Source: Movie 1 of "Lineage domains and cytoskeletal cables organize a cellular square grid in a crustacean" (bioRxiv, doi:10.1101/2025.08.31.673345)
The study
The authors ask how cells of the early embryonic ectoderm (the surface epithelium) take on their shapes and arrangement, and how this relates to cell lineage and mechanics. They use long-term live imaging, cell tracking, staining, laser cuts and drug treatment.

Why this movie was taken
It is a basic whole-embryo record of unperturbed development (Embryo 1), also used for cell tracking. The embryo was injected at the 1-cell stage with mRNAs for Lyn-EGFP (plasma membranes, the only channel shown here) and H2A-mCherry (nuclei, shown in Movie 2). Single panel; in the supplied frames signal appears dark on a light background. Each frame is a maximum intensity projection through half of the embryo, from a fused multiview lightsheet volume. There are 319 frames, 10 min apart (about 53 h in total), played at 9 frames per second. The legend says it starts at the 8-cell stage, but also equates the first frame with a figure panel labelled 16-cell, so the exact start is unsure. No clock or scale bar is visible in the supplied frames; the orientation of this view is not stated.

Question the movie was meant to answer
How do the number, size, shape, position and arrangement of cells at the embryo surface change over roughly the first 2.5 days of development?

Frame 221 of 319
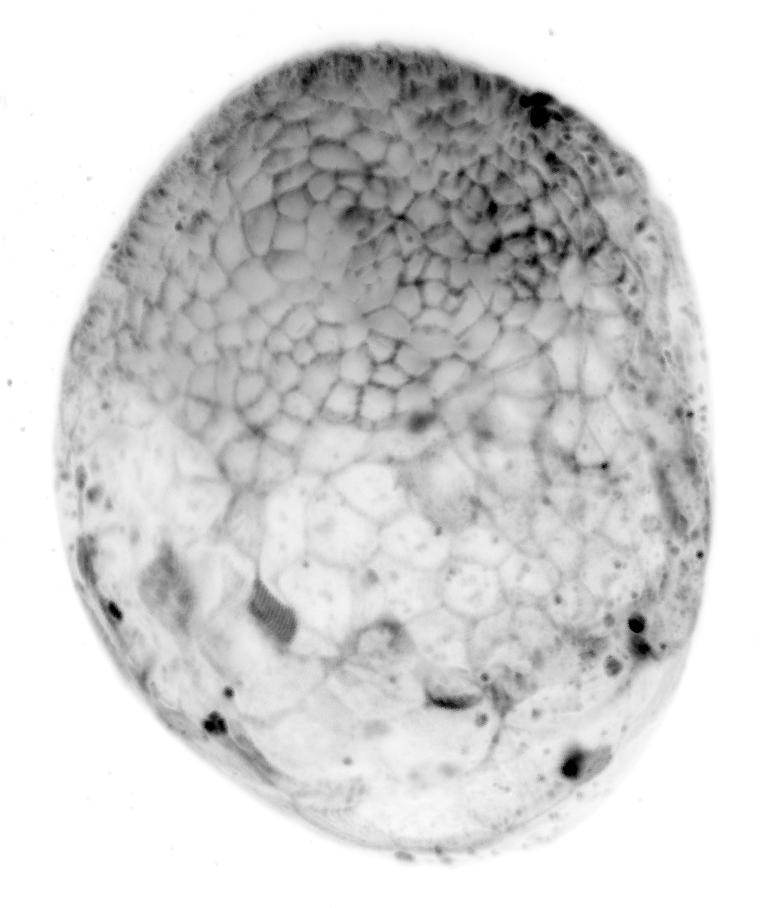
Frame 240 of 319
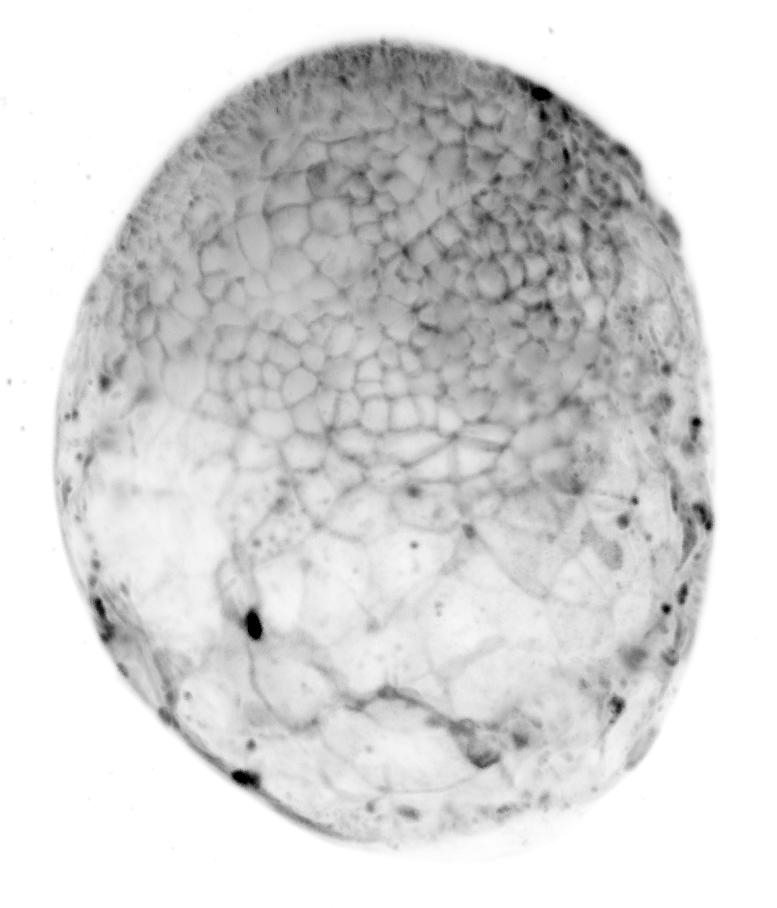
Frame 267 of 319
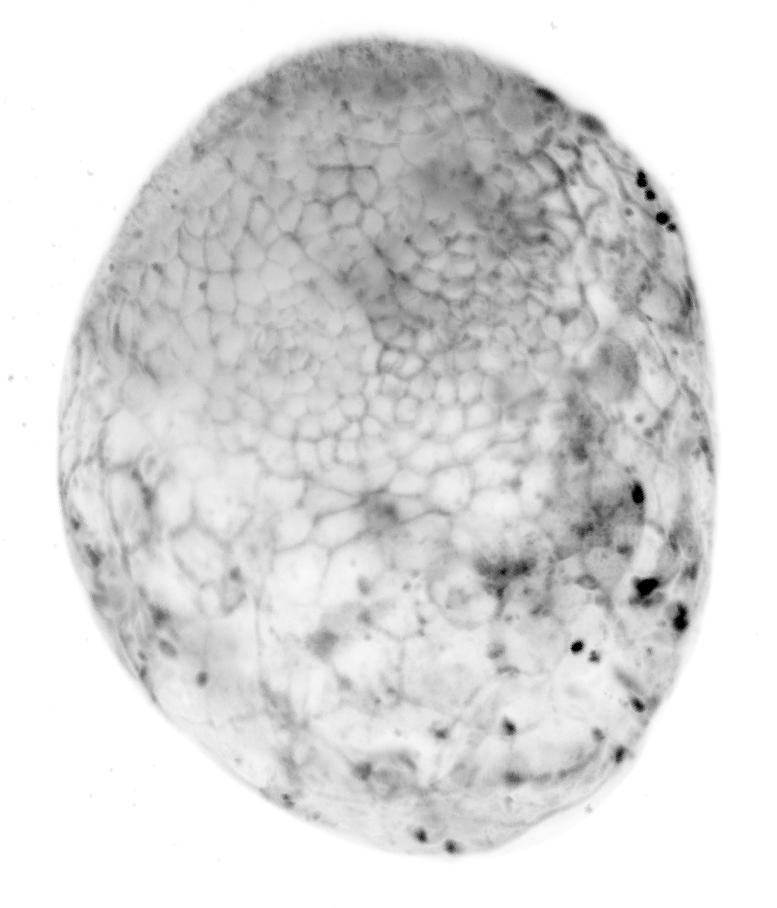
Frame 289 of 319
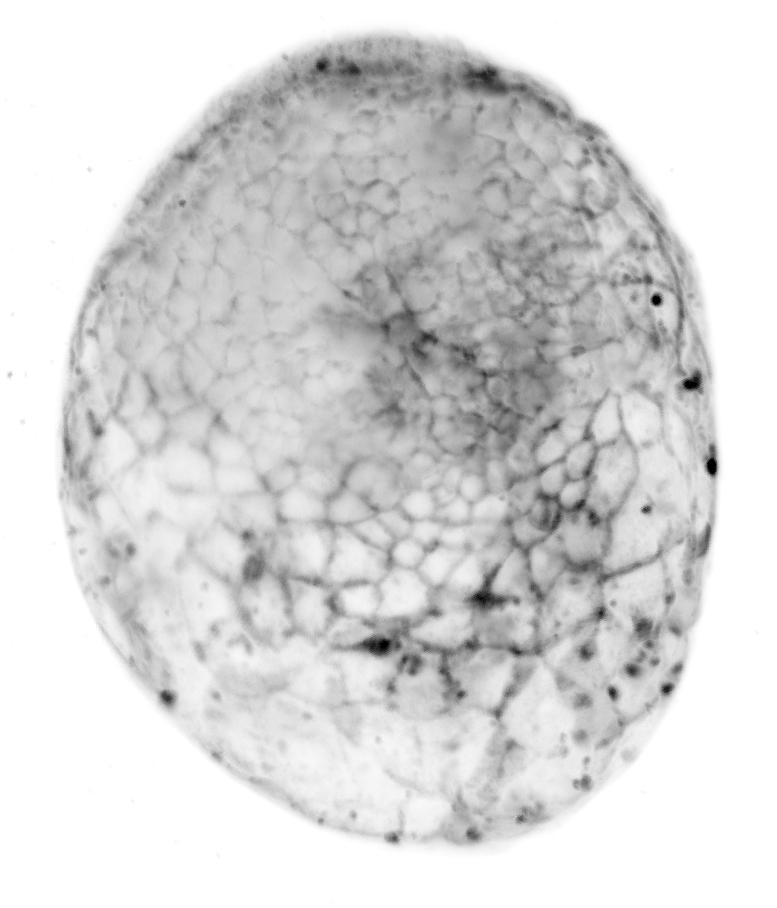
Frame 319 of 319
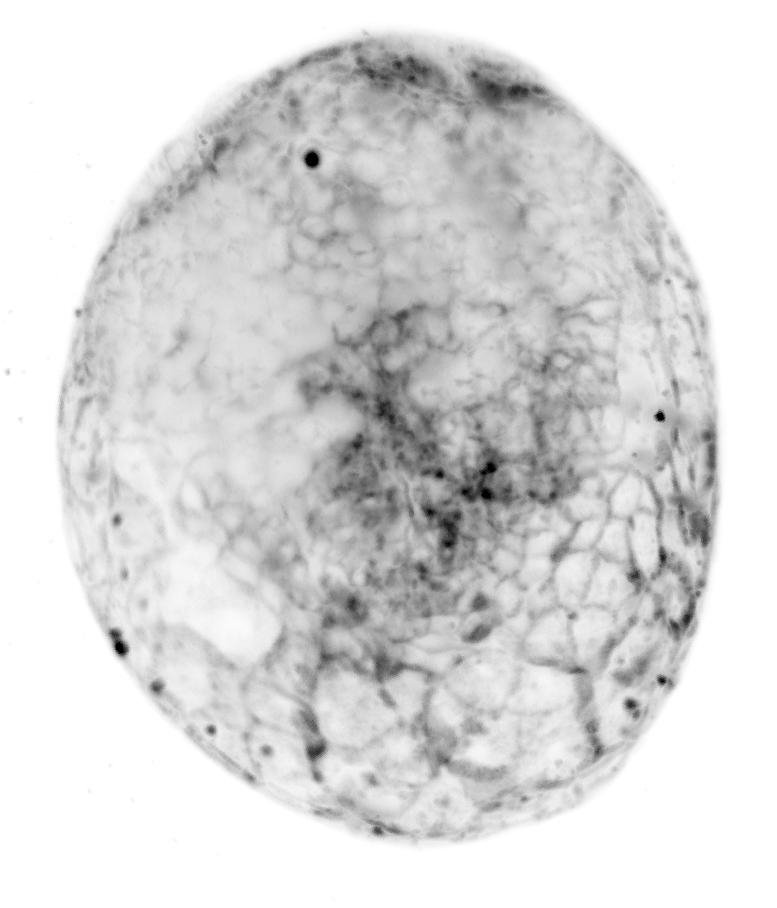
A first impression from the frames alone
Strong cell borders appear first at the flank and then across the lower outer region, like a front of contact strengthening. Frames show a lower outer region at 255 that is pale, with faint, disorganised contacts. Dense clumps appear at the flank by 264-267. Crisp, thick-bordered polygons occupy the flank by 273-282, reach the middle of the lower region by 289-291, and fill much of the lower field by 300-309. The notes describe local contractions but not this overall progression. Inference: thin overlapping cells may be converted progressively into a cohesive, contracted epithelium by a mechanical or signalling front. Alternatives are bordered cells migrating or being carried in, a mitotic wave, or turning of the embryo. The upper territory fades over the same period, which argues against a simple global change in contrast.

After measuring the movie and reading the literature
Outer cells gain borders while sheet slides
In one crustacean embryo, pale cells around the germ disc gain stronger borders at about two days while the whole sheet slides down over the yolk; once the sliding is subtracted, no clear travelling wave of strengthening remains.

Late in this movie the tissue below the germ disc changes look. Around frame 255 it is pale, with broad faint outlines; by 270 a row of dark-edged polygons lies beside the disc, and by 300 such cells fill much of the lower field.

What does not hold comes first. The reader saw a front running from flank to middle. Order between flank and middle depends on the criterion: fixed thresholds favour the flank, a half-rise criterion favours the middle. Downward progression is clear in image coordinates, about 6 px per frame, but the sheet itself is sliding down: 40 lower patches move 26-123 px, median 92. When tissue is followed, strengthening comes at frames 271-279 in every starting row, without significant order (rho 0.27, p 0.12, 35 of 40 patches crossing). With overlapping scatter I cannot exclude a weak order, but no separate wave is needed. The lower left does not strengthen at all (3 of 15 patches rise).

What does hold is strengthening itself. Of 40 lower patches followed forward from a regular grid, 39 rise, 26 of them by more than half, while only 8 of 24 upper-disc patches rise. In a fixed window line signal doubles as the upper disc fades. So it is neither a contrast change nor, as far as moderate flow tracking allows, pure arrival of bordered cells. Single-cell identity was not secured: nine tagged points wander onto borders and change neighbours.

The cause is untested. Flat cells becoming taller would give stronger lines in projection, and 23 of 35 material quads shrink, but 12 grow and the median is only 0.86. Withdrawal of a thin overlying sheet fits nearly as well, since faint large outlines and grey overlaps vanish just then. Divisions, which raise border density, could contribute. Surface-only maps, nuclei of this half, side views, a myosin block and a second embryo are needed, and none can be had from these files; the other three movies could not test repetition.

The paper reports that the disc expands and migrates over the yolk among extraembryonic tissue, and warns about late projections; I found no account of these borders in the passages and six figures opened. Insect serosa compaction is the nearest known behaviour. This is one embryo, half of one side, and at best a new case of a known kind.

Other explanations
(1) Arrival of already bordered cells only: the sheet moves a median 92 px, but followed patches rise in 39 of 40. Track drift could fake part of it. 12%.
(2) Projection or tilt (side walls or crowding darken lines near the limb): borders are dark at y 500-560, away from the limb, and the lower-left, also near a limb, falls (3 of 15 rise). 8% alone.
(3) Withdrawal of a thin overlying sheet that reveals bordered cells: faint large outlines and grey overlap patches vanish in frames 258-274; the near-simultaneous timing fits this as well. No depth test possible. 18%, may be combined.
(4) Division raising border density: small new cells appear by eye at frame 285 near tags 1-2; nuclei of this half are not supplied; the other half shows no wave. 8% alone.
(5) Global contrast: rejected, opposite trends.
(6) Whole-embryo turning: contributes to movement; not modelled in 3D. It alone would not raise followed patches except through (2).

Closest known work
Nearest: PMC3828757 (opened, passages), Tribolium serosa goes from flat sheet to tall wedge-shaped cells as it contracts into the dorsal organ. Same: thin yolk-covering tissue becoming compact; differs: insect, late, large contraction (about 15-fold area loss), shown with F-actin. Left as new here: only that tissue beside the Parhyale germ disc gains border signal at about 54-56 hpf, near-simultaneously once movement is removed, in one embryo; tallness is not shown.
PMC7645651 (opened, passages): Tribolium serosa spreads and compacts at its margin past the equator; similar geometry, different tissue.
PMC9574639 (opened, passages): spider dorsal field spreading over yolk; no border change in the passages read.
PMC5929908 (opened, passages): Parhyale lightsheet from 3 days, thin dorsal extraembryonic tissue; nuclei only, later.
PMC6231767 (abstract only): Megaselia serosa spreading.
Classical Parhyale staging and amphipod dorsal-organ papers were not reachable, so absence in print is not shown.

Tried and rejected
Withdrawn: tracing back from sites already strong at frame 301 is selected on the outcome; replaced by a forward grid. Withdrawn: 'tagged cells keep their identity'. Of 9 tags, 8 end higher than at frame 269 but only 3 more than double and one falls; crops show neighbours changing and tags sitting on borders. Withdrawn: image front (6 px/frame) outrunning flow (2-5.5 px/frame) as evidence for a front, because order vanishes in the tissue frame. Withdrawn: firm statement that the middle leads or that the flank leads. Movie 2 nuclei for the same cells: early patterns do not match. Movie 3 margins: shadow, hands, rotation. Watershed areas: merging.

